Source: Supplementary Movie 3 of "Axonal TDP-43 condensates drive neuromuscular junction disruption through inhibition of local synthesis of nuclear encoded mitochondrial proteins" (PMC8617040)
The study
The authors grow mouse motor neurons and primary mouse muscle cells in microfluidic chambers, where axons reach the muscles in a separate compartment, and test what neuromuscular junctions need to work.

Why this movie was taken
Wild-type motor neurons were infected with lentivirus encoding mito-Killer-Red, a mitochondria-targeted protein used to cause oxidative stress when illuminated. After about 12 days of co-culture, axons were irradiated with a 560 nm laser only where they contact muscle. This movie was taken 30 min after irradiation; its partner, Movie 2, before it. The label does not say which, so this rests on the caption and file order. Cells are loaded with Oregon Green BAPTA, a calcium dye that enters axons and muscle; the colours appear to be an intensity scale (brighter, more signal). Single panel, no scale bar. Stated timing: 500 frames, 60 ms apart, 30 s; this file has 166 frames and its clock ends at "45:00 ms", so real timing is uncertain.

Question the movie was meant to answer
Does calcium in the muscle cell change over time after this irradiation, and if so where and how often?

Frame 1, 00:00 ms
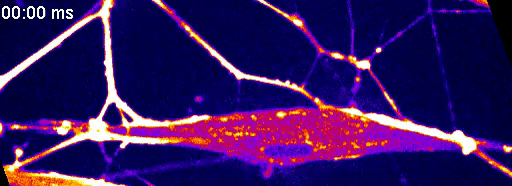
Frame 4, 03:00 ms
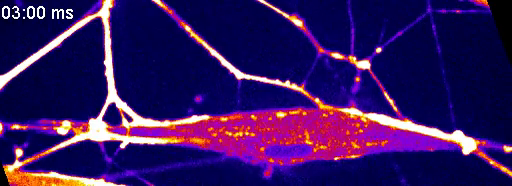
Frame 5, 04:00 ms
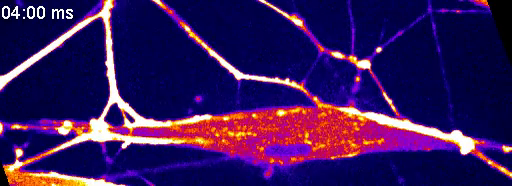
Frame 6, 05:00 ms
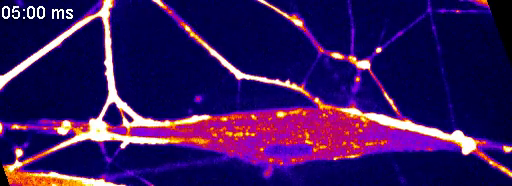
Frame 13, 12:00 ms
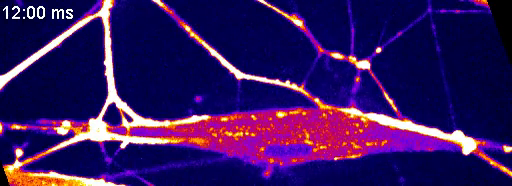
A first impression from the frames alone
The main muscle cell has stopped firing in step with its neighbour, although the neighbour is about as active as before. Frames and notes: the main cell fires 4 times (frames 5, 44, 103, 112) and only frame 103 coincides with a neighbour event. The neighbour fires about 40 times in 166 frames. In the partner movie 28 of 33 main-cell events fell in the same step as a neighbour event. Inference: what failed is a shared link (a shared motor axon, its terminals on this cell, or electrical coupling), and not excitability of the whole culture. If the same bundle drives the neighbour, its continued firing would mean axons still conduct and the local terminal is what fails. That is more specific than a general fall in activity. Only one pair of cells is seen.

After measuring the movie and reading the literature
Irradiated muscle no longer follows its active neighbour
In one pair of cultured muscle cells, the central cell followed 27 of 43 calcium flashes of its neighbour before the nerve contacts on it were irradiated and only 1 of 38 afterwards, although the neighbour stayed about as active; why is untested.

The tests that would settle the cause could not be run here: no nerve or receptor block, no gap-junction blocker, no unirradiated pair, no full-rate frames. What follows concerns one pair of muscle cells.

The spindle-shaped cell in the centre and a second cell, visible only as an edge at bottom left, flashed together before irradiation. In Movie 2 the main cell flashes 34 times and the neighbour 43; 27 fall in the same frame against about 9 by chance, with a correlation of 0.68, steady throughout. Afterwards the main cell flashes 4 times and the neighbour 38; one coincidence is the chance level and the correlation is 0.07. The main cell follows 27 of 43 neighbour flashes before and 1 of 38 after. Movement of the field does not create the neighbour's flashes. The first reader's observation holds.

That the few remaining main-cell flashes are themselves unpaired is weaker: 1 of 4, p=0.048, and in two of the three misses the neighbour flashes one frame later. Following was also incomplete before: 16 of 43 were missed. A small hidden response is absent after irradiation, but also before, so it tells us nothing.

The main muscle can still fire: its flashes are of similar size and its twitches vigorous. Activity did not fail everywhere, since the neighbour continues. Fig. 6b shows this field with the bleach box over the main cell; the neighbour lies mostly just outside, perhaps 1-2 um away. The same laboratory found that non-connected myotubes innervated by the same axons contract together, and that TTX on the neuron side abolishes synchronised transients. Loss of shared nerve drive to the main cell is the best explanation, about 55%, inferred.

That axons still conduct is not shown. Axon signal is saturated or flat. The neighbour's intervals shift from mostly 3 frames to 4-5, and myotubes in this system twitch without nerves, so the neighbour may be running on its own (25%). Electrical coupling, known in neuron-free cultures, is untested. Brightness and background differ between the two movies.

The paper reports the fall in activity per muscle, with bleached controls near 100%; I found no analysis of neighbours. Desynchronised muscle under curare is known. This is a new local instance of a known kind.

Next: correlate cells inside and outside the bleach box in the paper's existing irradiated and control recordings (13 and 12 NMJs). Then apply TTX to the neuron side after irradiation: if the neighbour stops, its axon was still conducting.

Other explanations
1. Both cells lost nerve drive and the neighbour now runs on its own, about 25%. For: spontaneous twitching regardless of innervation; neighbour's intervals change from mostly 3 to 4-5 frames; its bundle appears to cross the box. Against: similar event count, brisk flashes. Untested; would remove any claim that axons still conduct.
2. Lost electrical coupling between muscles, about 8%. For: neuron-free rat myotubes can be coupled. Against: visible gap between the cell bodies; killer-red was in the neurons. Untested: no blocker.
3. Spontaneous drift or change of drive in 30 min, about 6%. For: one pair, no unirradiated pair; focus or display differs between movies. Against: synchrony steady through the earlier movie; bleached controls keep their rate in Fig. 6d, which does not test synchrony.
4. Direct light damage to the main muscle, about 4%. Against: its flashes and twitches persist; Fig. 6d controls.
5. Sampling, motion or colour-scale artefact, about 2%. For: thinned frames; two near misses by one frame. Against: r=0.68 before under identical treatment; no motion at neighbour-only events.

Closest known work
Nearest: PMC4359927 (opened by keyword; same laboratory, microfluidic motor neuron-muscle culture): simultaneous strong contractions in non-connected myotubes innervated by the same axons; TTX on the neuron side abolishes synchronised neuromuscular transients; non-innervated myotubes do not correlate. Left as new: one cell's contacts irradiated, that cell stops following (1/38) while its neighbour stays active, in one pair.
PMC7599749 (opened by keyword): co-cultured myotubes contract as a unified network; tubocurarine leaves irregular spasms instead of synchrony. Same: weaker transmission, lost synchrony. Differs: whole dish, drug.
PMC5095645 (opened by keyword): neuron-free rat myotubes electrically coupled; supports rival 2.
PMC8617040 (source, opened): same manipulation, single-muscle rates only.
PMC4026683, PMC4074103 (search openings only): oxidative stress impairs motor terminals and transmitter release.

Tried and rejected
Motion as the source of neighbour flashes: rejected. Threshold dependence: none across four pairs. Lagged coupling: no lag to 5 frames stands out, but with 4 main events power is low. Small main-cell response at neighbour-only events: absent both before and after, so dropped as evidence. A refractory rule before irradiation: following 11/22 within 3 frames of a main event against 16/21 later, suggestive only. Third muscle at top right as witness: too noisy. Axon calcium: no consistent signal; the left-branch value after irradiation coincides with movement. Fig. 6c match by eye: none. Movies 4-5 as further pairs: unsuitable.

